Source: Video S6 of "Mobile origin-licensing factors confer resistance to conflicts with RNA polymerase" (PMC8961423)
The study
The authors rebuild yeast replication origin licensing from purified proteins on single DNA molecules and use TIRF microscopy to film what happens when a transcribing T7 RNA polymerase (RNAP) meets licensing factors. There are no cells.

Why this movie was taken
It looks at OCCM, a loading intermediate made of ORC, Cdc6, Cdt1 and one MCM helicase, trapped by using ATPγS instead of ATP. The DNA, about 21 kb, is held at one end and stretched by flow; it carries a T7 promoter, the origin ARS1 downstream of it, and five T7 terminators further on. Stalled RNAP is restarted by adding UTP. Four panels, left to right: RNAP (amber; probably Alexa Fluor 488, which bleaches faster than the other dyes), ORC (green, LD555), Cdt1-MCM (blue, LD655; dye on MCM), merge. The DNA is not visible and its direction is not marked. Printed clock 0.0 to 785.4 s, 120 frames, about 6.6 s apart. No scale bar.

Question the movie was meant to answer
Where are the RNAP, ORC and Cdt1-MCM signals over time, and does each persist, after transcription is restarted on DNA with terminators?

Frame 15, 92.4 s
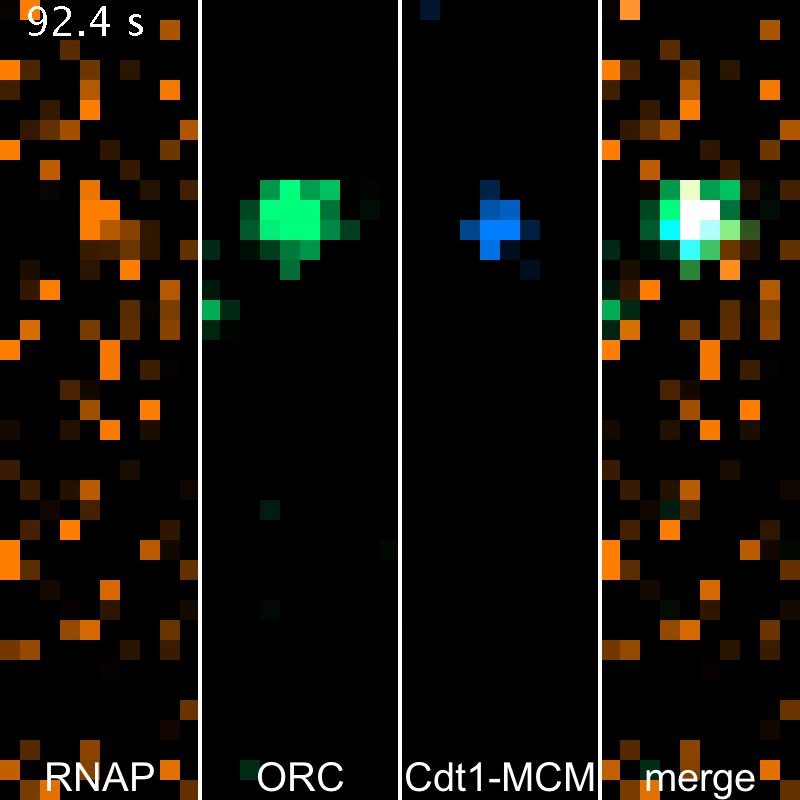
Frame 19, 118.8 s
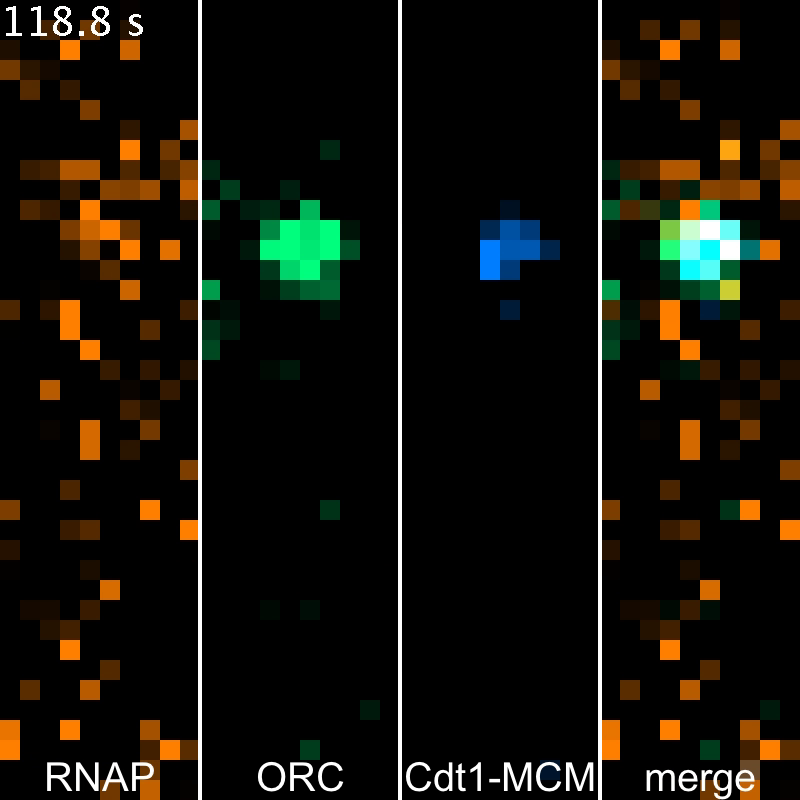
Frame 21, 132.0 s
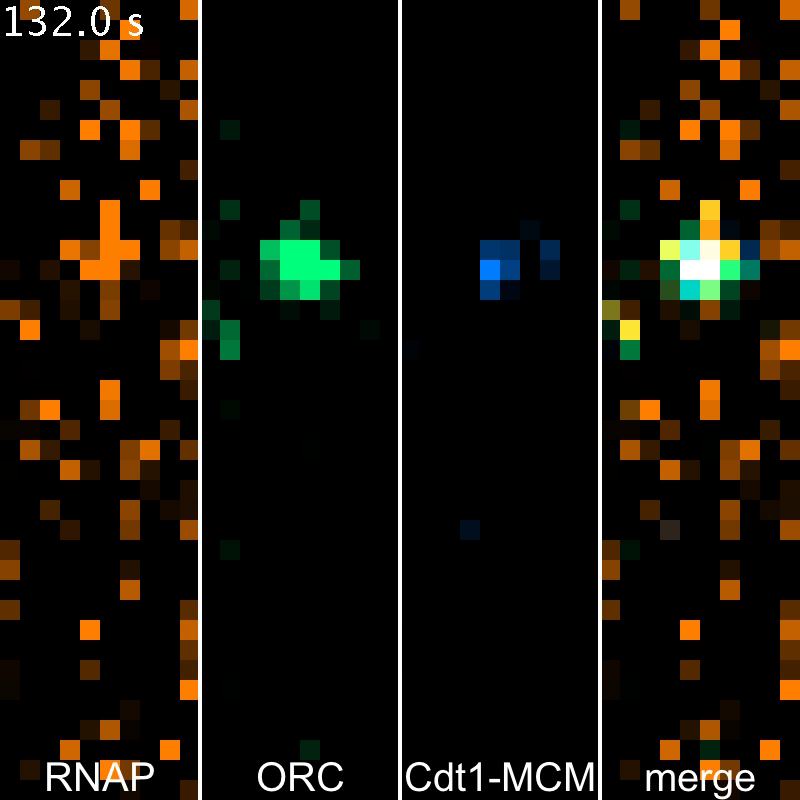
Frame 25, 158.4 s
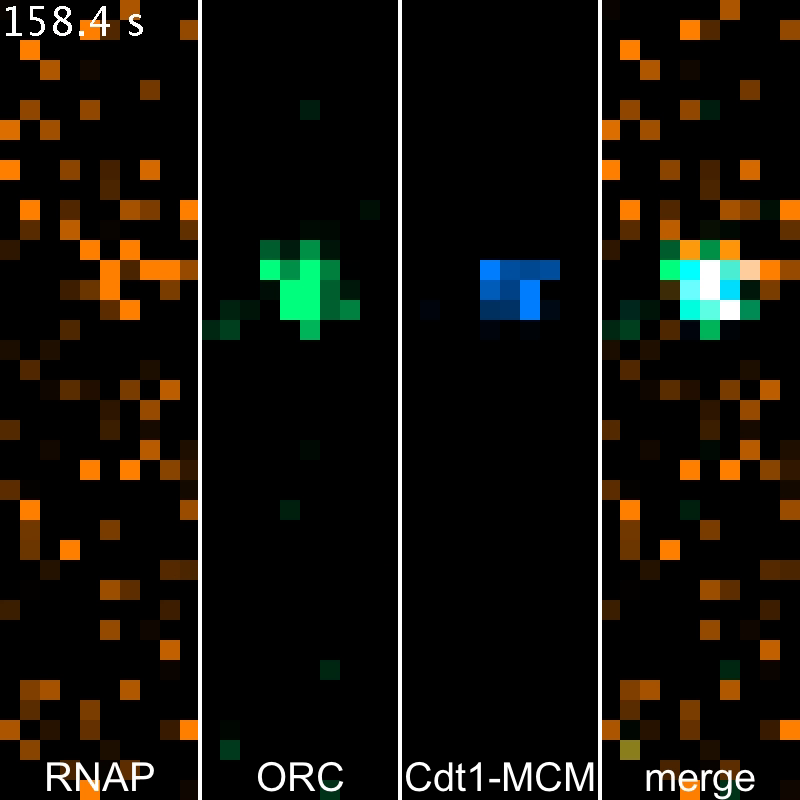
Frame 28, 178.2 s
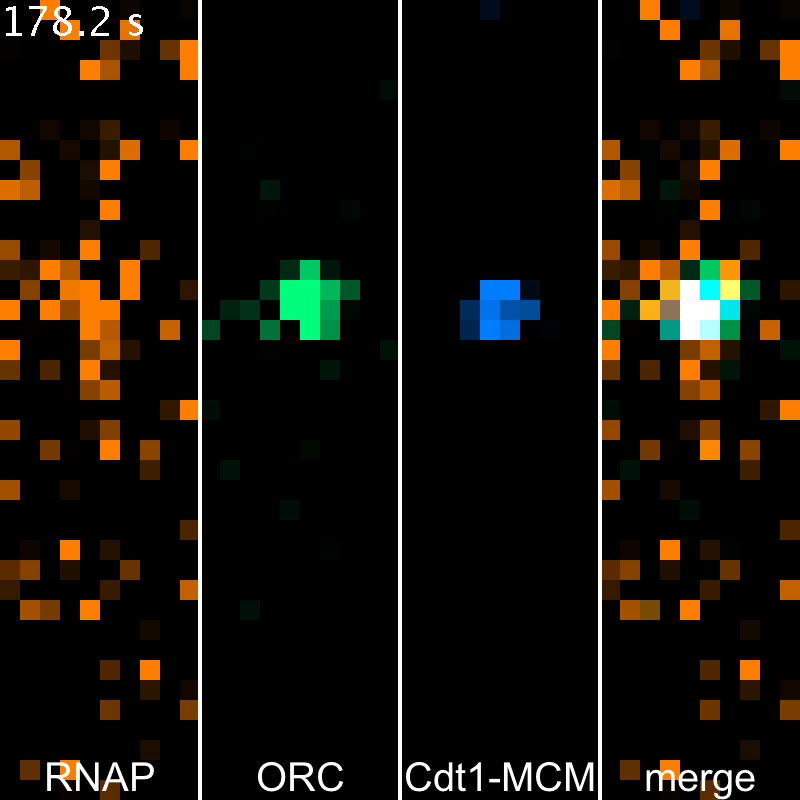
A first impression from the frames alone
ORC and MCM travel with RNAP as one unit at about the approach speed, with no resolvable stall at first contact. Seen: RNAP closes on the co-localised ORC-MCM spot, then all three signals move one way for over 200 s (compact RNAP on the complex at 204.6, 231.0, 290.4 and 297.0 s), and RNAP's average pace is not visibly lower than on approach. Known: ORC in OCCM binds ARS1 sequence-specifically with Cdc6, and ATPγS blocks progression, so a roadblock or eviction would be reasonable outcomes. Inference: a single-MCM intermediate can probably be forced off its origin and slid without disassembly, and the origin-specific contacts cost RNAP little. One molecule; contact and DNA extension are unseen.

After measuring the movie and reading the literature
Transcribing polymerase pushes a helicase-loading complex along DNA
In the one molecule filmed, a transcribing polymerase reaches a half-built helicase-loading complex and its ORC and MCM signals then travel with it without a long halt, which the source paper already reports and measures over many molecules.

Three tests this claim needs cannot be run here: a no-UTP control, a fiducial on the DNA, and a second OCCM molecule. Everything below rests on 1 of 1 molecule.

What is seen is clear. RNAP starts 4.1-4.5 camera pixels behind a joint ORC-MCM spot. Fitted contact is at 71-83 s; the spot starts its one-way run at 83-98 s. From then until RNAP light is lost after 304 s, the three signals share a path, RNAP mostly within 0.4 px of the complex. ORC and MCM stay together (SD 0.28 px) and neither loses a large share of its light. In Video S5 RNAP passes a stationary ORC, so co-movement is not forced by the assay.

No long halt is seen at contact. A 20 s stall fits RNAP's track worse than none by 7.7 log units, a 33 s stall by 34. The same test found all 12 simulated stalls of 20 or 33 s, but with DNA wander it often misjudged their length and gave one false 13 s stall in three stall-free runs. Stalls under 20 s remain possible, and two measurements lean that way: the 5-25 s lag and RNAP's slow stretch at 92-125 s.

The pace claim is weaker. In the image, approach is 0.038-0.042 px/s and pushing 0.046; measured against the drifting complex, approach is 0.051-0.069. The complex still wanders by 3 px after transcription has ended, which gives a slope error of about 16% of the pushing rate. A modest slowing cannot be seen.

The origin claim is untested. The starting gap exceeds the 2.3-2.6 px of three other movies, and Fig. S7F, apparently this molecule, plots the complex near 6.5 kb rather than 5 kb. Against that, OCCM binding in the population clusters at ARS1 and DNA wander blurs position. I call it even odds.

The paper already reports the event. RNAP pushes OCCM in 65.6% of 151 collisions and most stay intact. It also measures the cost: rate falls from 30.0 to 26.0 nt/s, pausing rises almost threefold, and RNAP is ejected in 23.2%. The authors suggest stronger engagement with ARS1, or ORC as an obstacle. 'Little cost' is too strong.

Amber is lost about 20 s before the complex stops (fitted 325 s). Bleaching with unseen transcription to the terminators is the simplest reading; the authors did not use this dye for outcomes.

Verdict: confirmed, already in the source, low interest.

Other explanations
1. DNA extension or stage drift makes the main movement (about 3%). For: the complex wanders 20.2-23.3 px after 330 s, ORC and MCM together (level correlation 0.95). Against: false slopes in 99 s windows reach at most 0.019 px/s, under half the pushing rate, and RNAP closes 4 px on the complex first. Drift probably explains the pre-contact backward shift (inference).
2. RNAP bypasses and the complex slides on its own (about 1%). Against: offset near zero for about 160-200 s; the paper never saw bypass for OCCM.
3. A hidden stall of 5-20 s at contact (about 35%). For: the lag and locally slow RNAP. Against: 20 s or more fits worse by at least 7.7 log units, and simulated stalls of 20 s were detected. DNA wander could mask or mimic one.
4. Not an intact OCCM, for example lacking Cdc6 or Cdt1 (cannot tell, about 15%). Both are undyed.

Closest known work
PMC8961423 (opened): the source and nearest result. Same event, with rate, pausing, ejection and integrity over many molecules; it finds a modest cost where this finding suggests almost none. Nothing is left as new in the observation.
PMC7998030 (opened, passages): ORC diffuses on DNA; cites suggested sliding loading intermediates and MCM displacement by RNAP. No RNAP-OCCM collision in the passages read.
PMC6532929 (opened, passages): RNA Pol II relocates Mcm2-7 at yeast rDNA in cells; no OCCM.
PMC4680849 (could not be opened): cited by the source for MCM repositioning by RNAP.
PMC10593741 (search abstract only): ORC and MCM mobility on chromatinized origins.

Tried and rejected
Frame-by-frame RNAP centroids: too noisy. A two-speed RNAP track gained only about 2.7 log units over one line. A burst of 0.076 px/s before 134 s is within later drift. The mmc4 gap of 0.84 px came from mistracked frames; averaging gave 2.6 px. The mmc3 gap, 3.8 px, is not a clean comparison because many MCMs sit off ARS1 there. First dwell scan had grid-edge fits and no positive control; replaced by a check. My earlier 75% for an off-ARS1 start was lowered to 50% after Fig. 1B and S1D. Travel of about 1 px after RNAP loss was not claimed as sliding, since AF488 bleaching is simpler. mmc1.pdf page 14 could not be shown.

